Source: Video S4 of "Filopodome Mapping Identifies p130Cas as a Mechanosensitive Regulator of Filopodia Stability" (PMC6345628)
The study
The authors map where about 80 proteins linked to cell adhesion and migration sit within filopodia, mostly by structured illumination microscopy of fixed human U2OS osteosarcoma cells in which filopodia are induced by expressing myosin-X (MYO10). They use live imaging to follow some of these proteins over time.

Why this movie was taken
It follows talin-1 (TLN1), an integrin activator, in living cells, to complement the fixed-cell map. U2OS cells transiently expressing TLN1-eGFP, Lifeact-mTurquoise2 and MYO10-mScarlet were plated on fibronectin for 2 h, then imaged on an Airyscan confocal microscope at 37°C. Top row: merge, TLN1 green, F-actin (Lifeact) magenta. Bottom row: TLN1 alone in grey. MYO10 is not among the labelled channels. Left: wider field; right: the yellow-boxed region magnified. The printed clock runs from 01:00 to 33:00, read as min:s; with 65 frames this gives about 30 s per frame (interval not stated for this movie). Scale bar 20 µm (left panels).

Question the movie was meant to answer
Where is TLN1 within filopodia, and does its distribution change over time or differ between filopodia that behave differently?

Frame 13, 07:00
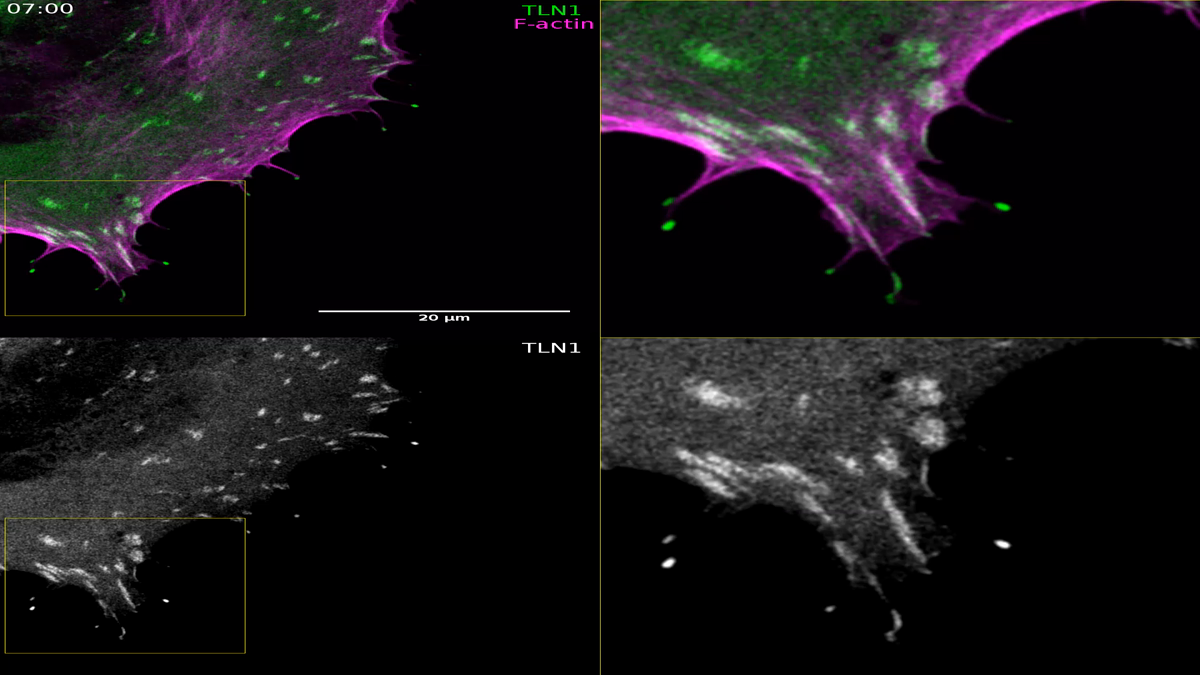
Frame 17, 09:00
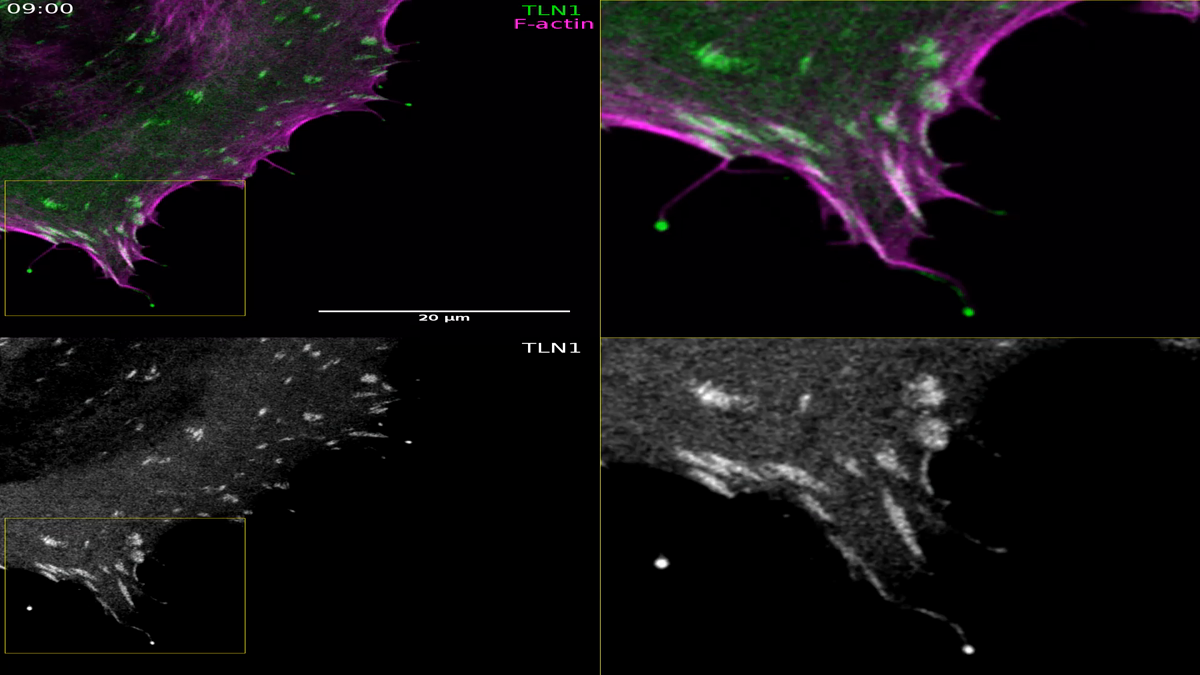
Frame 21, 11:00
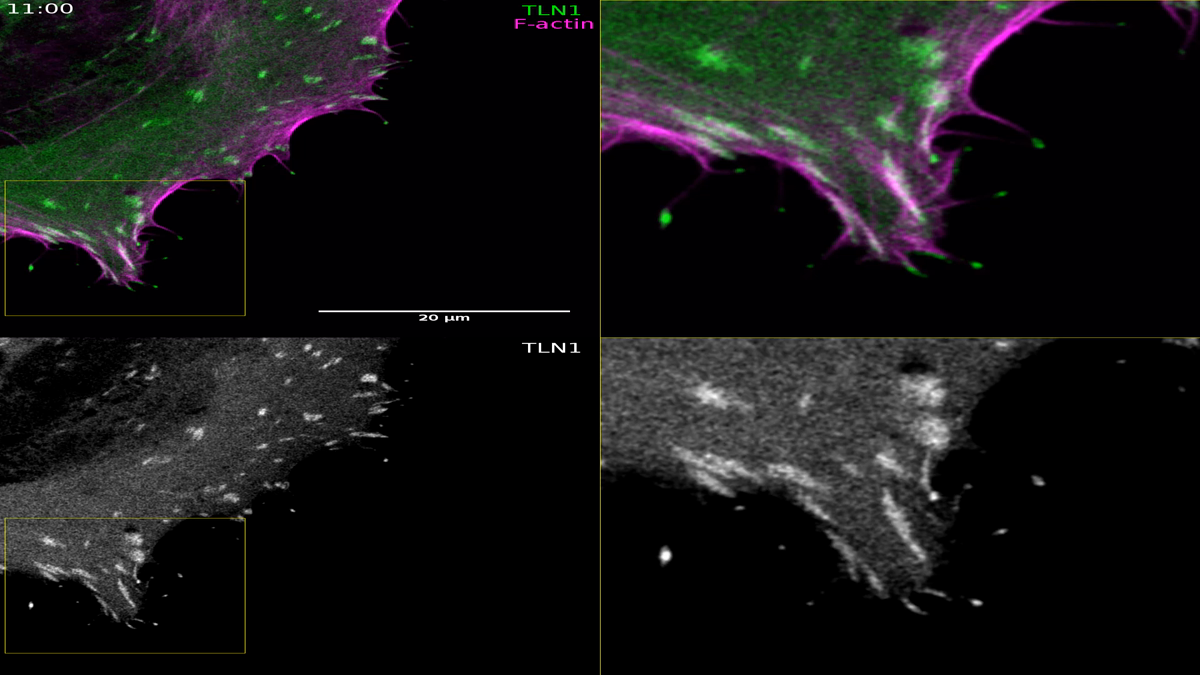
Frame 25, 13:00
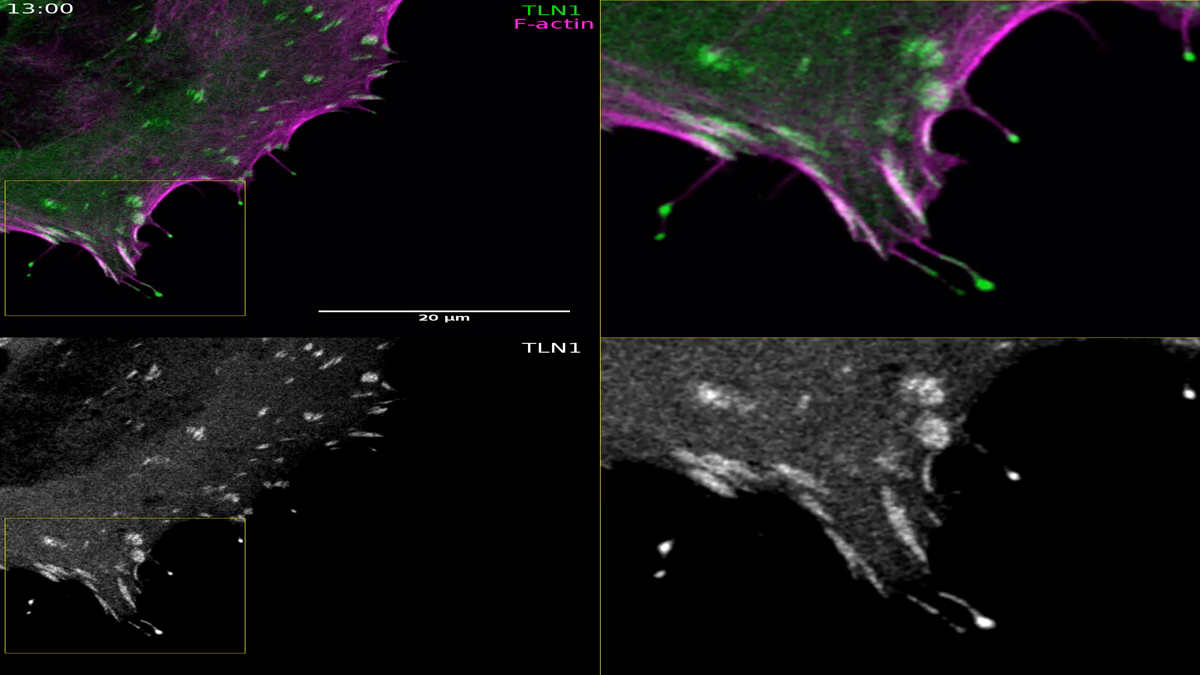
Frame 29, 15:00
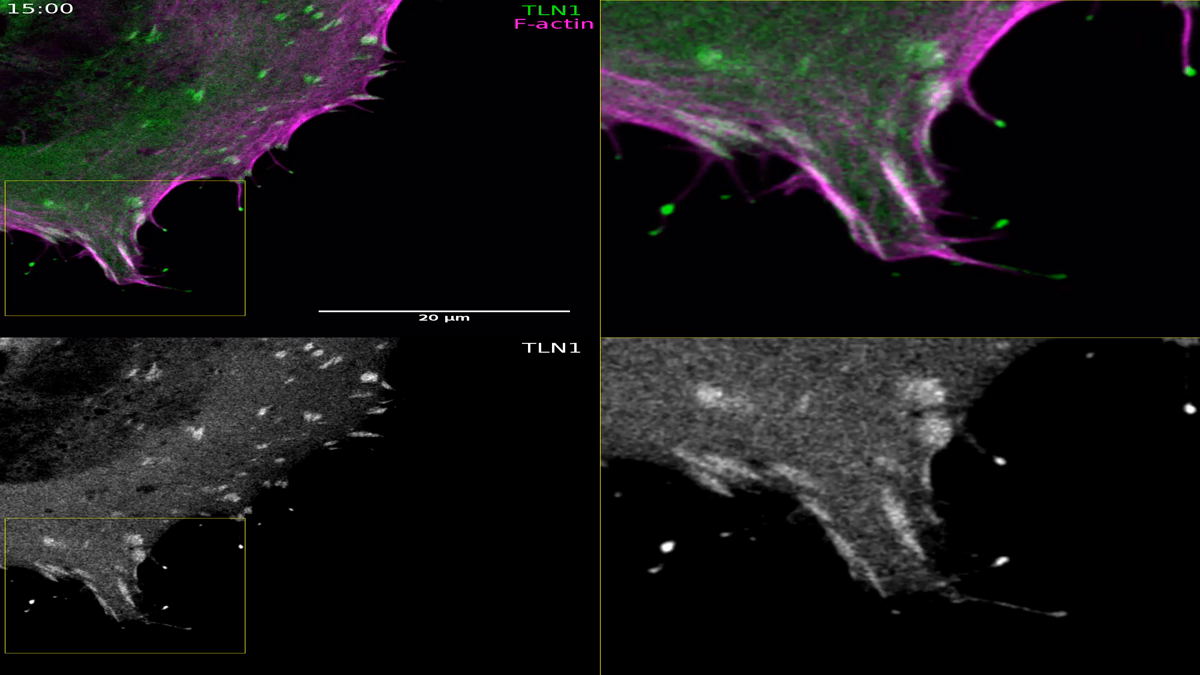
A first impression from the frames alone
Talin spreads along the distal shaft shortly before or as filopodia collapse, and may predict failure better than tip talin. Seen: shaft-lining TLN1 comes within about 0.5-1.5 min of bending, buckling or loss in several episodes. They are the talin-lined right-flank filopodium at 05:30 that is no longer lined by 06:00, trailing shaft talin at 09:00 before collapse at 09:30, two bright shafts at 13:00-13:30 before packing by 14:00-14:30, the shaft at 18:00 before the folded mass at 19:00, the curved left-flank shaft around 25:30-26:00 before the clump at 26:30, and the lined right-prong filopodium at 30:00-31:00 before its S-bend at 31:30. The left-flank filopodium, held much longer, kept compact talin for most of its life. Known: talin can couple integrins to actin, and filopodial actin flows rearward. Inference: loss of tip confinement (integrin disengagement, MYO10 detachment or faster retrograde flow) may release talin along the bundle and signal coming collapse. Retraction may equally have begun already and be concentrating talin passively. The right-flank filopodium recompacted its talin at 24:30 before failing later, so lining is not a point of no return.

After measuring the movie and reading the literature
Talin sometimes lines filopodia, without reliably predicting collapse
In one filmed cell the adhesion protein talin sometimes spread from the tip down the shaft of cell 'fingers', clearly before crumpling in only two of six episodes, and half of all spreading events reversed, so the movie does not show that it predicts failure.

What could not be tested comes first. Prediction needs second-scale imaging of many filopodia, and a cause needs a membrane marker plus MYO10 and active-integrin reporters. This is one cell at about 30 s per frame, and no other movie shows talin. The available test, failure after lined versus compact talin, gave no robust difference.

Filopodia are thin actin-filled fingers whose tips carry integrins and their activator talin. The first reader proposed that talin spreading down the shaft warns of collapse.

The spreading is real. In the cleanest case (frames 24-26) length stays at 2.4-2.6 um and shaft Lifeact is flat while shaft talin/Lifeact rises from 0.08 to 1.58; the tip then comes back 1.5 um. Packing of actin cannot explain that example.

Clear order holds in only two of the six listed episodes. In the second (57-62) the lined prong first grows from 1.9 to 3.3 um, then folds. Elsewhere the shaft bends before lining (32-35), talin is folded before the lined state (16-17), loss is not shown (10-13), or a lamellipodium reaches the tip (49-52). After the bend-first episode, a large talin tip persists for about seven minutes.

Within 60 s, 17/35 lined objects failed against 29/88 compact ones (p=0.15). Against my reading, lined fractions are higher at 60 and 90 s at all three thresholds, and the lowest threshold gives p=0.05 and 0.03; those values ignore repeated sampling and multiple tests. For it, 12/24 lining onsets recompacted while tracked, and 4/12 shortening steps were lined beforehand, near the 36/125 base rate. A modest association remains possible; a predictor is not shown.

In the BCAR1 movie, one filopodium is lined from the first frame and later coils. That fits the reader's idea, but the onset is not filmed. MYO10-channel signal follows BCAR1 early and not later, so shared release is only a suggestion. Another filopodium retracts abruptly with a compact tip.

The paper says talin is at tips irrespective of stability and shows one still, Figure 5D; I found no account of lining. It does describe paxillin moving into stable shafts. The nearest opened paper, PMC6689027, shows MYO10 tip comets breaking into patches that move toward the cell; PMC8960877 describes buckling and coiling. What remains new is small: talin does something similar, sometimes at constant length, reversibly. Its cause is untested.

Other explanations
1. Lining is a genuine early sign of raised collapse risk (about 20%). For: C (1 clean case), F, and the higher 60-90 s fractions. Against: p 0.15-0.47 at thresholds 35 and 50 for those horizons; 12/24 reversals; 4/12 shortening steps lined, close to the 36/125 base rate.
2. Passive packing, folding or projection of a coiling shaft (about 15% as main cause). For: bent or ring-shaped talin and actin at 28, 37, 62. Against: at 25-26 actin does not rise with talin and the shaft is extended. No volume marker, so untested elsewhere.
3. Shaft adhesion formation/stabilisation (about 5%). For: paper's paxillin in stable shafts; one thin prong lined at 42-44 keeps its length. Against: most episodes last 0.5-2 min.
4. Motion smear/channel lag: may explain talin-actin offsets; unlikely for a straight shaft lined in two consecutive frames (25-26).

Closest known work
Nearest opened: PMC6689027 (keyword passages): formin inhibition breaks MYO10 tip comets into patches moving toward the cell body, sometimes also in control cells, at the speed of actin retrograde movement. Same: tip complex leaves along the shaft. Left as new here: the protein is talin, lining can occur at constant length (1 clean case) or during growth (1 case); no predictive value shown.
PMC8960877 (opened, keyword passages): filopodia rotate, buckle, coil and shorten through actin twist; covers the bending, no talin redistribution.
PMC4589889 (opened, keyword passages): talin-integrin-RIAM/lamellipodin complex at live filopodial tips; nothing seen on lining before collapse.
PMC8456781 (opened, keyword passages): talin and MYO10 activate integrin at tips, inactive integrin along shafts; no talin-lining time course seen.
Abstract only, not opened: PMC4167701 (beta3-integrin shaft adhesions mature with lamellipodial advance), PMC5651867 (integrin-beta translocates along filopodia during extension), PMC11527427 (MYO10 abundance along filopodia).

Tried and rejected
Failure after lined versus brightness-matched compact tips, three thresholds by three horizons: 2 of 9 tests at p about 0.05 or below, both at the lowest threshold, uncorrected. Gate and length variants at 30 s: p 0.32-0.50 against bright compact tips in the visible output, which was truncated. Distance to the edge changed little into or out of lining (threshold 35 medians -0.03 and -0.07 um; shortened >0.5 um on entry 3, on exit 2; threshold 50: 2 and 4), so timing is unresolved. Passive actin packing rejected for frames 25-26 only. Tip/shaft ratio not used (saturation). ITGA5, PXN, PI(3,4)P2 and FMNL3 movies sampled, no counterpart measured. Search on prediction of collapse: no direct match.

